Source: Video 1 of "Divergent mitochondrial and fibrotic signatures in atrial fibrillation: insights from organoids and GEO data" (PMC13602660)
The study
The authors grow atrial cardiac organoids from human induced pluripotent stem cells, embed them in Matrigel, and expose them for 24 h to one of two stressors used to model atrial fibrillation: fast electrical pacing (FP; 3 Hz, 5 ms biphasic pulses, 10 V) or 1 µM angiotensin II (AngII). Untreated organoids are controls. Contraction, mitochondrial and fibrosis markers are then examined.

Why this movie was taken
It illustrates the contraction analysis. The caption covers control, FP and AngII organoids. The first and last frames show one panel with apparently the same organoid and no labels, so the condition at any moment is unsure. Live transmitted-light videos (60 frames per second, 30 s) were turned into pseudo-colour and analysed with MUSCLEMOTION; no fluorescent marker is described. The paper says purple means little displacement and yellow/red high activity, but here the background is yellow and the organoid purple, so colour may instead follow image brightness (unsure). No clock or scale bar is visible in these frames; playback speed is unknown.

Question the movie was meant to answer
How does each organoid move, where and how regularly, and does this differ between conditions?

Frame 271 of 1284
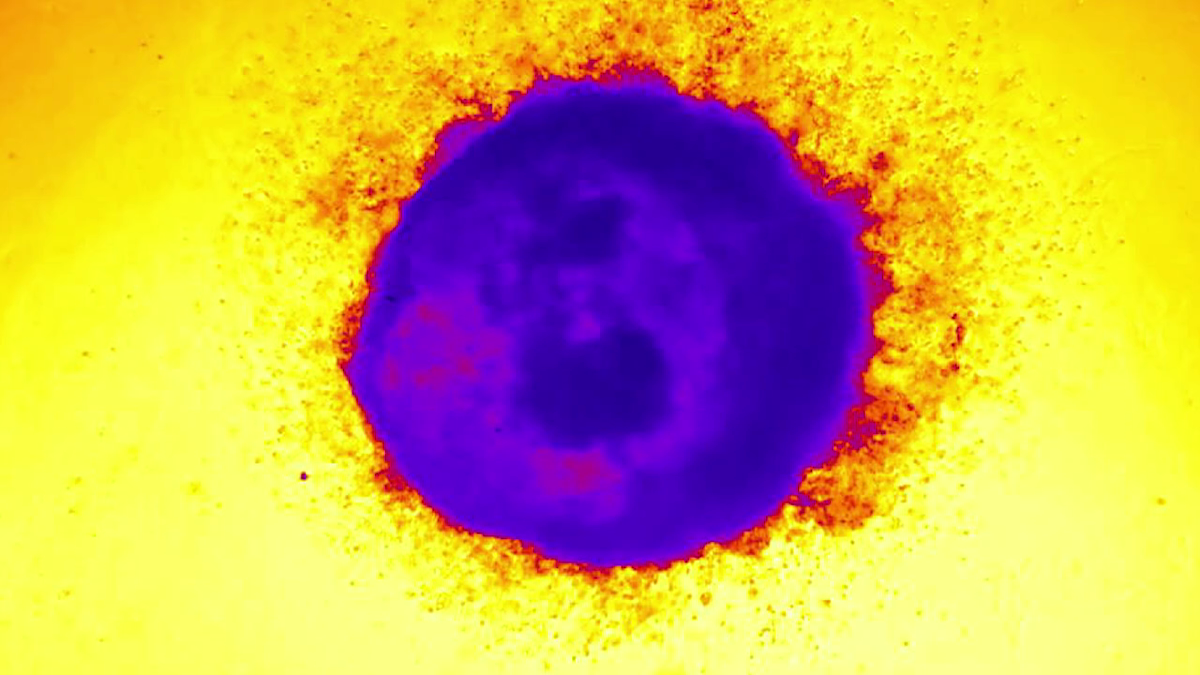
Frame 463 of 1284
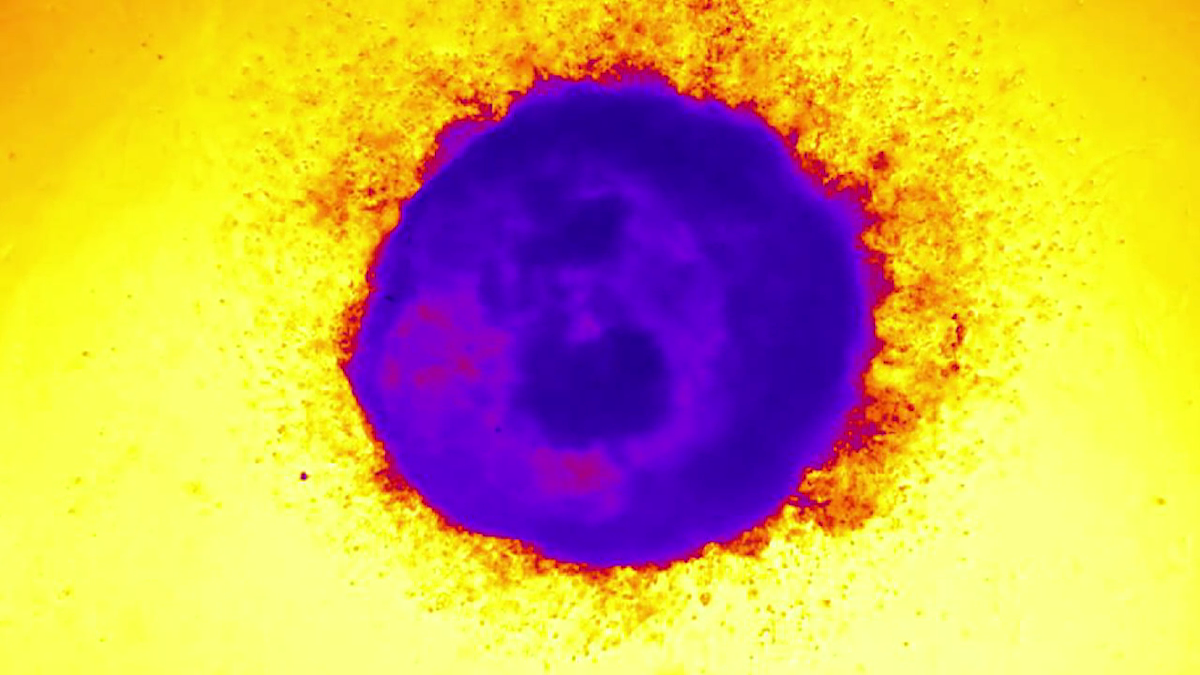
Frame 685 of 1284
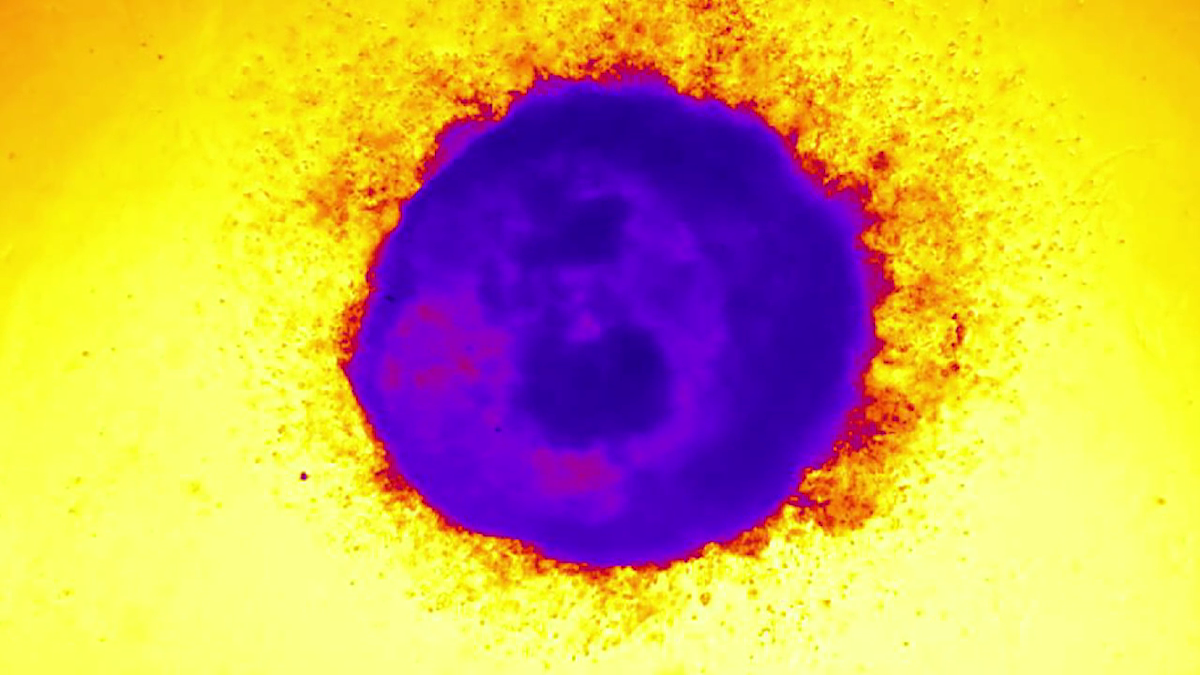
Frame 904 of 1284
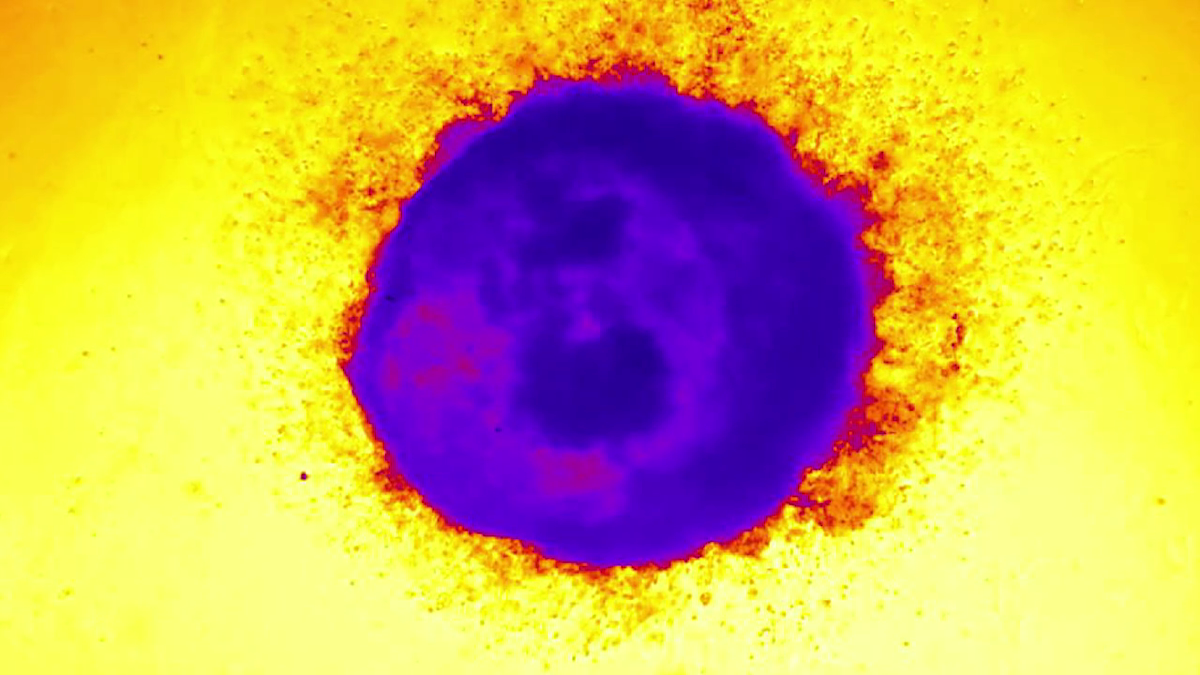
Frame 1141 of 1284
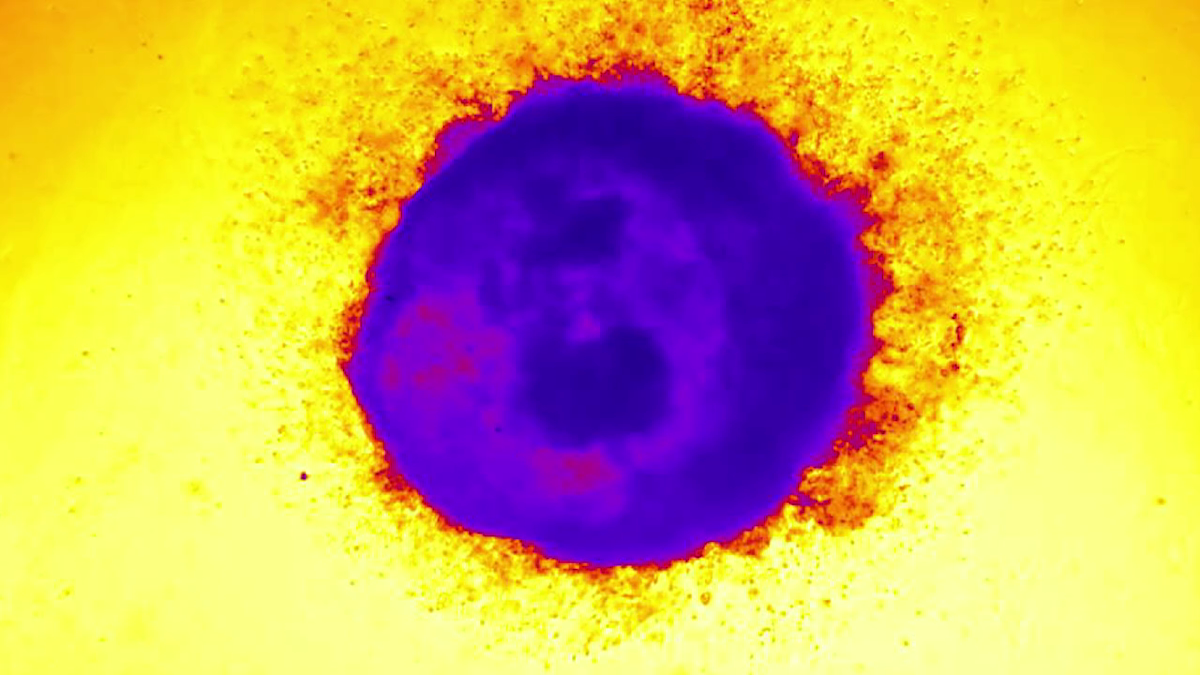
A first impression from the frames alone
Two regular beats of different rate slide through each other in one organoid without capture. By the notes' frame-by-frame measurements, the thick-fringed flank twitches every ~43.6 frames and the margin near the upper dense mass every ~47.6. They nearly coincide around frames 54, 527 and 1009 and separate again each time. In well-coupled myocardium the faster pacemaker is expected to capture the slower one. Two pacemaking regions with little electrical coupling is therefore the likely inference. Each twitch moves the opposite margin outward, so mechanical coupling persists where electrical locking does not. Fused aggregates, a fold, fibrous tissue or lost gap junctions could each isolate the regions. The treatment of this organoid is unlabelled.

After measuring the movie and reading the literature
Lab-grown heart organoids beat with several independent rhythms
In all three lab-grown atrial organoids filmed, different patches of the wall moved to different beats at the same time; in one, two neighbouring steady beats drifted past each other without visibly locking, although why is untested.

What is untested comes first. Only motion was filmed: no voltage, calcium, pacing or border staining. The movies are unlabelled, and the paper's Fig. 3 could not be opened. Electrical isolation, its cause and any link to treatment are therefore inference.

The observation holds. In the main movie the right, thick-fringed flank pulls inward every 43.6 frames (28 beats, SD 1.1) and the upper margin every 47.7 (25 beats, SD 1.0). They meet near frames 54, 528 and 1010, as claimed, and part each time. The kymograph shows this without fitting. A 46.8-frame line in the empty background was the main artefact worry, but it explains 2% there, while the margin peaks at 47.7 with 51% and drops to 16% at 46.9.

One measurement goes against the word "two". After both rhythms are removed, a component near 50.4 frames remains at the upper left margin, beside the second patch. It is not leakage from the other two and is the best period at 246-252 degrees. A third patch is probable, slow rate change is possible. "At least two" is the safe count.

Do the patches influence each other's timing? No effect was detected in 2 of 2 tests in main and 6 of 6 in MOESM2. In main these tests would catch a shift of 1.5 frames (3% of a period) 99% of the time, but 0.5 frame only about a quarter to a third of the time. Strong coupling is excluded, weak coupling is not. The opposite wall bulges when the flank contracts, so force is transmitted.

The pattern repeats in 2 of 2 other movies. MOESM2 has three sectors at 35.0, 26.5 and 24.2 frames. MOESM3 has about six irregular foci; 0 of 15 pairs coincide above chance, though partial locking could be missed. So 3 of 3 organoids carry different beats at different sites, and 2 of 3 carry regular sliding trains. If the files are one per condition, a control is included, which would count against treatment as the sole cause; this mapping is an assumption. Patchy muscle, poor joining, and fusion of pooled organoids all remain open.

The paper calls controls coordinated and stressed organoids fragmented; simultaneous rhythms are not mentioned in the passages read. The nearest system opened shows circular beating or one initiation point; heart cells or spheroids in contact usually lock. Separate beating areas are familiar from embryoid bodies (established knowledge). This is a well-measured new case of a known kind. Calcium imaging across the borders, in labelled controls, would decide.

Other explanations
1. Encoding or sampling artefact: background R2 0.023 at 46.8 against edge 0.506 at 47.7, organoid-localised. <2%.
2. One pacemaker with conduction block: main has two regular trains near 11:10 and MOESM2 three periods with no simple ratio, about 5% there. For MOESM3's irregular foci it is a live rival, about 25%: 0 of 15 pairs coincide above chance (lowest p 0.09), but power is limited.
3. Fused or overlapping organoids: 26 per case were pooled into bulk Matrigel. One continuous outline is seen in each movie, but fusion before filming would leave the rhythms real and change only the cause. About 20% as cause; not testable.
4. Treatment-induced uncoupling or fibrosis: not testable without labels. About 25% as main cause. If the three files are one per condition, the control shows it too and this weakens; that mapping is assumed.
5. Second rhythm as passive gel pull: would share A's period; it does not. Rejected.
6. Weak coupling with phase drift: below about 3% of a period not excluded.

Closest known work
Nearest by system: PMC8192303 (opened), Matrigel-embedded heart-forming organoids with a circular beating pattern or a wave from one initiation point. Same: hPSC aggregate differentiated in Matrigel. Differs: no simultaneous rhythms in the passages found.
Nearest by physics: PMC517946 (opened), two independently beating rat cells lock about 90 min after contact; and PMC8313529 (opened), spheroids locking through mechanical contact alone. Same: neighbouring oscillators of different rate. Differs: they lock, here no lock is detected.
PMC11838751 (opened): shell-electrode maps of organoids with one activation sequence.
PMC8633008, PMC9054831, PMC9715615 (opened): no matching report in the passages found.
PMC5059139 (abstract only): asynchronous calcium oscillations in mouse cardiac crescent.
Established knowledge, not found in print here: embryoid bodies often carry separate areas beating at different rates.
Left as new: the measured rates, places and lack of detected phase effect in 3 atrial organoids.

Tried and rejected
Whole-frame difference trace: drift hides the beats in main. ICA split MOESM2 poorly, so a period-tuned spatial filter was used (supervised) and checked by period scans. Control periods 45.6 and 50.3 gave raised SNR (2.06, 4.15); the idea that 50.3 is leakage from A and B was tested and rejected. My earlier statement that coupling of about 1% of the period would be detected was wrong; power tests put the limit near 3%. The 74- and 93-frame lines are background. The 44.4-frame line on the right flank may be rate change of A or more structure; undecided. Literature search covers titles and abstracts only, so absence is weak evidence.

